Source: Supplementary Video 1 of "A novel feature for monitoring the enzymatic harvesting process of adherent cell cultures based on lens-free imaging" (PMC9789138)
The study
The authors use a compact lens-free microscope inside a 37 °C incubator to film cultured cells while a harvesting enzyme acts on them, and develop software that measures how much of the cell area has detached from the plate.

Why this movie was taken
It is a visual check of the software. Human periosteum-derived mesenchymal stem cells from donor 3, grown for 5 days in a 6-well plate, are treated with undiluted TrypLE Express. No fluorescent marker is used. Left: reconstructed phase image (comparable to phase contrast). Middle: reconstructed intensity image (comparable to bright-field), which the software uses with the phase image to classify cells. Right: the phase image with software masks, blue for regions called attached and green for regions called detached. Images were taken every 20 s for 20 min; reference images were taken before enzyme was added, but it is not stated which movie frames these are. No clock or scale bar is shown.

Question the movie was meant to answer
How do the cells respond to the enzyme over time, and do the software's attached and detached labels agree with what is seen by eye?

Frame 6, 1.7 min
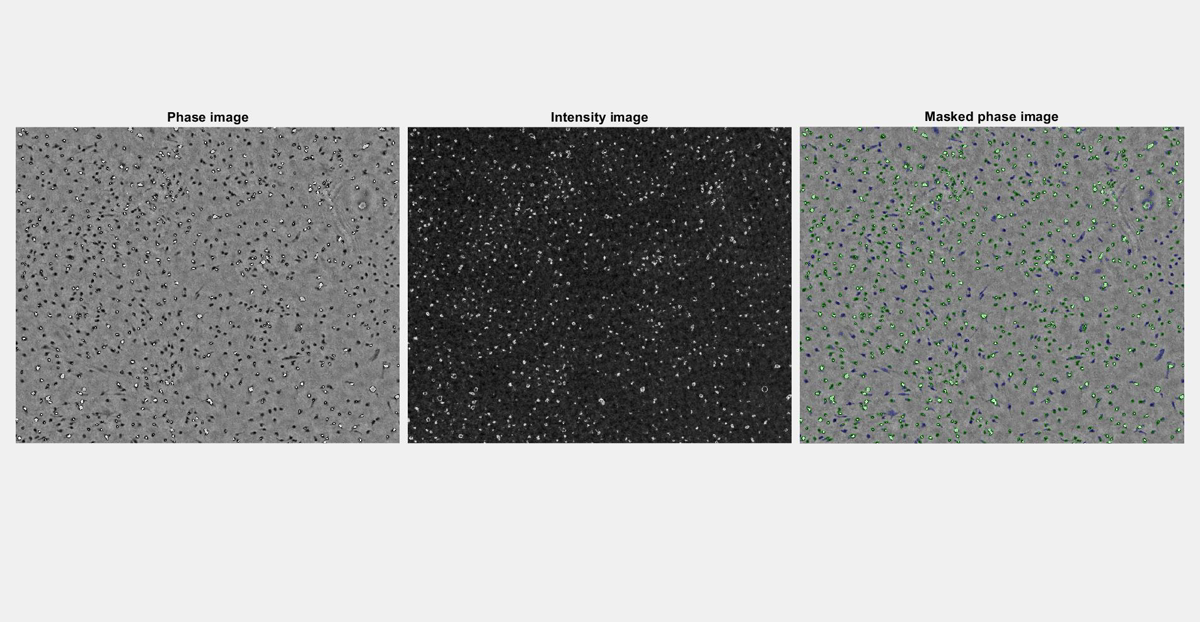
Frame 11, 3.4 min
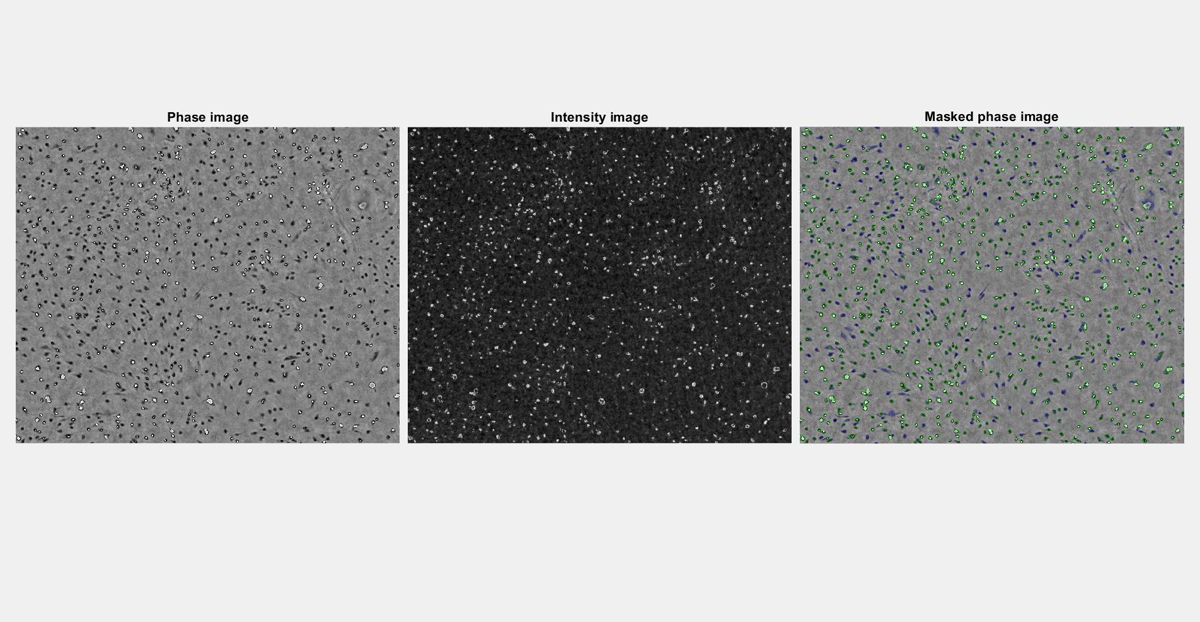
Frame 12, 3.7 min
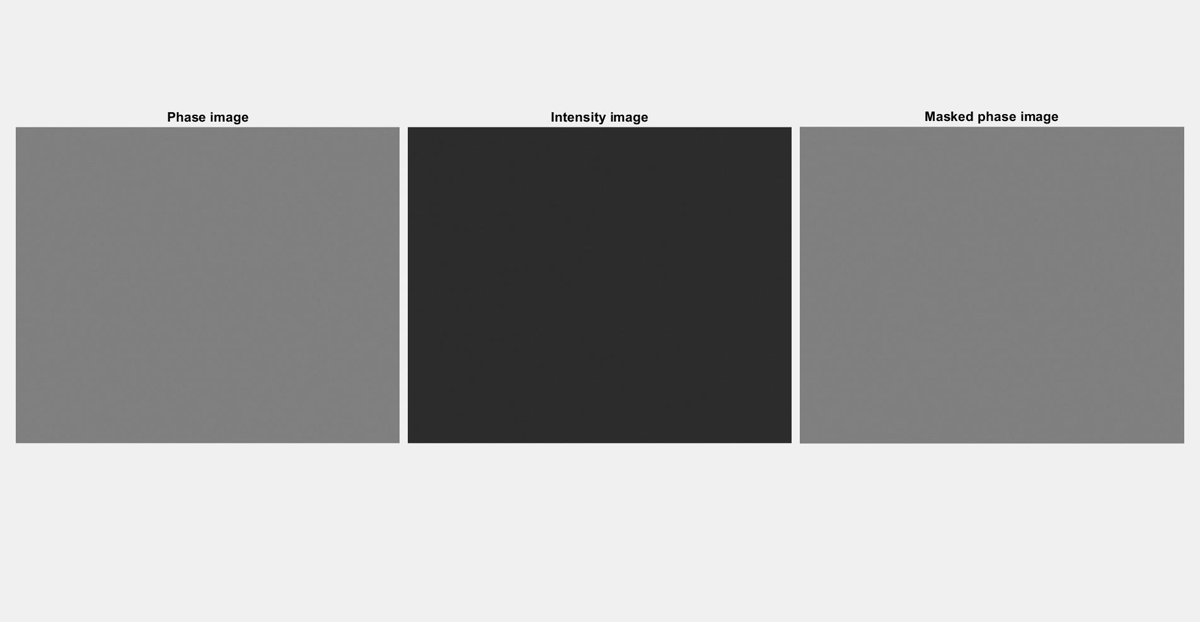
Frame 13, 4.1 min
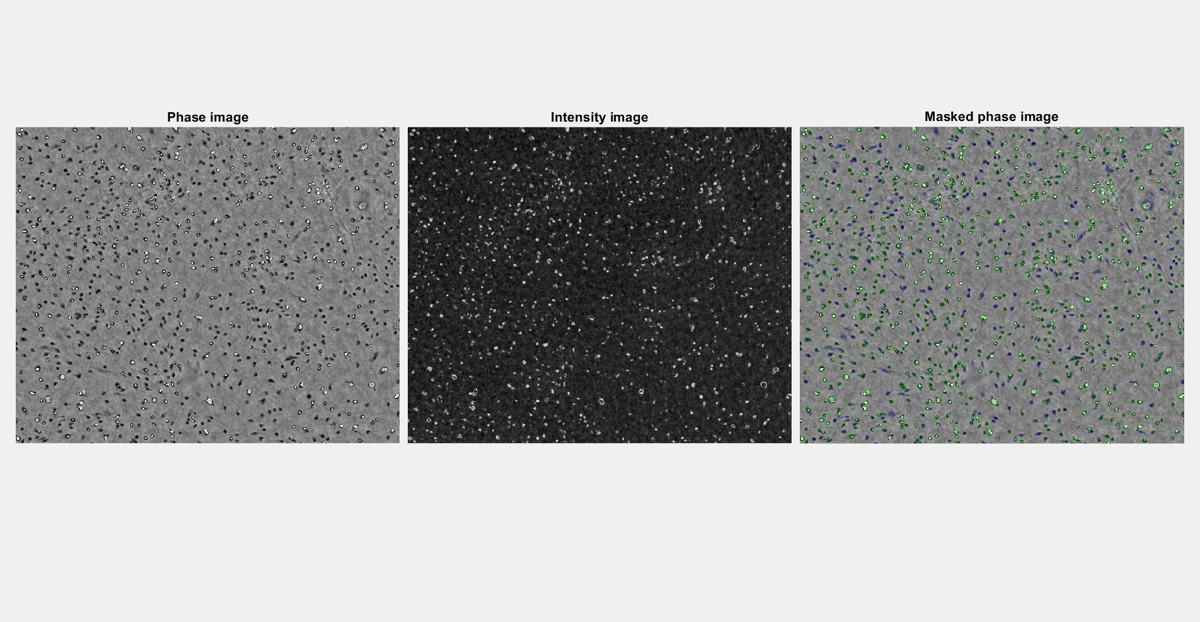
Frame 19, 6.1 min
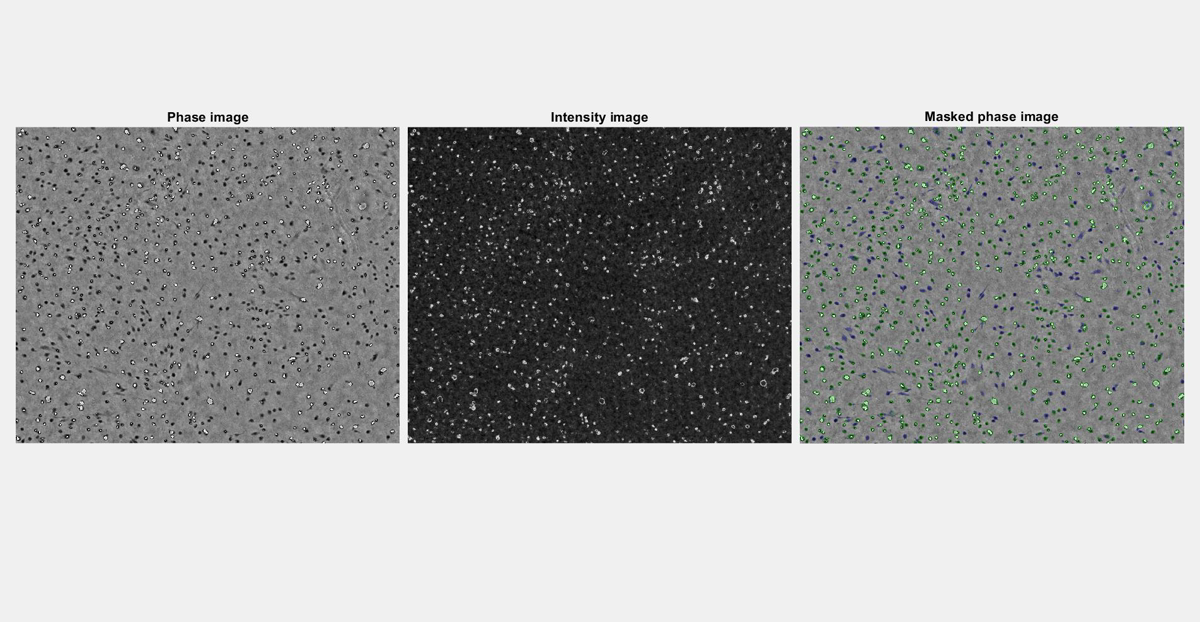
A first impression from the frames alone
Phase-centre inversion keeps advancing after the collapse and lags behind the detached label. Seen: detached labels reach about 82% of the labelled area by 1.7 min, yet about half of the cells still have dark phase centres at 4.1 min, a third at 12.2 and a fifth at 20.0. The dark-to-bright change is therefore a second, much slower step. Established: optical delay grows with thickness and index, and can wrap once it exceeds the reconstruction range. Inference: the inversion may report cortical rounding to greater height, swelling, or a small lift as the last tethers are cut. If it is lift, it could mark actual loosening better than the current label does.

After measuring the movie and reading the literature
Cells whiten minutes after being called detached
After the enzyme rounds the cells up, their centres turn from black to white in the phase image one by one over the next 20 minutes, often minutes after the software has called them detached, most likely because they become optically thick enough to overflow the phase scale.

When TrypLE reaches the layer, the long cells collapse into dark round spots within about two minutes. Their phase centres then turn white, cell by cell, for the rest of the movie. This is seen and confirmed. Bright centres are 26% at 1.7 and 4.1 min, 57% at 12.2 and 77% at 20.0 min, while the detached label covers 79%, 76%, 94% and 98% of labelled area. The first reader's dark shares were too low, most at 4.1 min (74%, not half).

Of 585 labelled long tracks, 310 took at least five minutes to hold a bright centre or never did; 71 turned at once and one turned before the label. The lag repeats in both other mask movies (396 of 706, 472 of 632), and the slow whitening in all four others opened. It is not a one-way switch: 404 of 588 tracks reverted at least once, and the bright share dips from 30% to 26% between 2.4 and 4.1 min alongside the label, during the stationary or re-attachment phase the authors describe.

The cause is untested, because the raw holograms are not available. The likeliest one is optical overflow: a rounder cell delays light more until its centre wraps to white. In five of five movies, cells darker at 4.1 min turn sooner (rho 0.22-0.44), with footprint nearly constant at the flip. Suspended cells are known to wrap in lens-free images, and slow rounding during enzymatic release is known in HeLa cells. Evidence against: centres darkened before the flip in only 130 of 245 main-movie cells, no better than chance, and became lighter just before it in 199.

Individual lift therefore remains a serious rival. Intensity rises slightly faster at the flip in all five movies, and cells move slightly more afterwards in two of the three tested, though a second movement test showed almost no difference. Global focus drift is unlikely: inversions are scattered in time and space. That inversion marks loosening better than the label is not shown; track loss did not differ in the main movie.

The lag is partly made by the software, since a bright phase pixel itself triggers the detached label. The source paper already reports darkening followed by a bright halo at complete detachment and shows it in Figs 3, 4, 5b, 6 and S4. Only the counted delay is new. It gives a modest caution: in these three masked movies, 'detached' includes many dark cells that the paper's own phase description would not call floating.

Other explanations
1. Small lift or defocus of each cell (about 20% as main cause). FOR: reconstruction plane set on attached cells, and authors equate the bright halo with floating. Intensity, the authors' detachment signal, rises before the flip in 199 of 245 cells and has a small extra rise at it: 1.46 against 0.96 grey levels per frame earlier (main), and 1.82/0.71, 2.15/1.23, 2.96/2.20, 1.93/0.91 in Videos 2-5. This corrects my earlier statement of no step. Steps after inversion are slightly larger: 0.37 to 0.43 px, p = 0.002 main; 0.40 to 0.42, p = 0.11 Video 2; 0.37 to 0.43, p = 0.02 Video 5. AGAINST: by intensity centroid over 5 frames, bright and dark labelled cells in the main movie differ by at most 0.08 px in the median (p = 0.27, 0.014, 0.80).
2. Global focus drift (about 3%). AGAINST: inversions scattered in time, no radial pattern; 44-52 tracked main-movie cells never turn. No fixed bead.
3. Swelling or index change (about 5%). No footprint growth; index not measurable.
4. Display or detection error (about 2%). Dark and bright cells coexist in one frame.
Better marker of loosening than the label: untested by flow. Track-end hazard per frame 0.0118 bright, 0.0119 dark in main; 0.0129 against 0.0084 in Video 2; 0.0128 against 0.0126 in Video 5. Only Video 2 leans that way, and track ends include merges and link failures.

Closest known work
Nearest: PMC9789138 (source, opened). Same dark-then-bright sequence, read as complete detachment. Left as new: only the counts of the delay.
PMC7678858 (opened in passages): suspended and mitotic cells are systematically wrapped in lens-free reconstruction once optical path exceeds lambda/2. Same likely optical cause; no enzyme time course.
PMC10165398 (opened in passages): HeLa cells round over 15 min under Accutase at 22 C through actomyosin. Same kind of slow rounding; different cell, enzyme, temperature and imaging.
PMC11723210 (title and abstract opening only): wrapped phase in lens-free imaging of large phase objects.

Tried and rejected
Wrong panel crop corrected. First tracking run empty, replaced. A check stopped part-way; its flip and darkness tests were rerun in all five movies, which overturned two earlier statements: that cells clearly darken before flipping, and that intensity shows no step. Movement as a sign of loosening: small and inconsistent. Track loss: no consistent difference. Spatial gradient: none by radius. Label classes in a check for the no-mask movie are meaningless and were ignored.

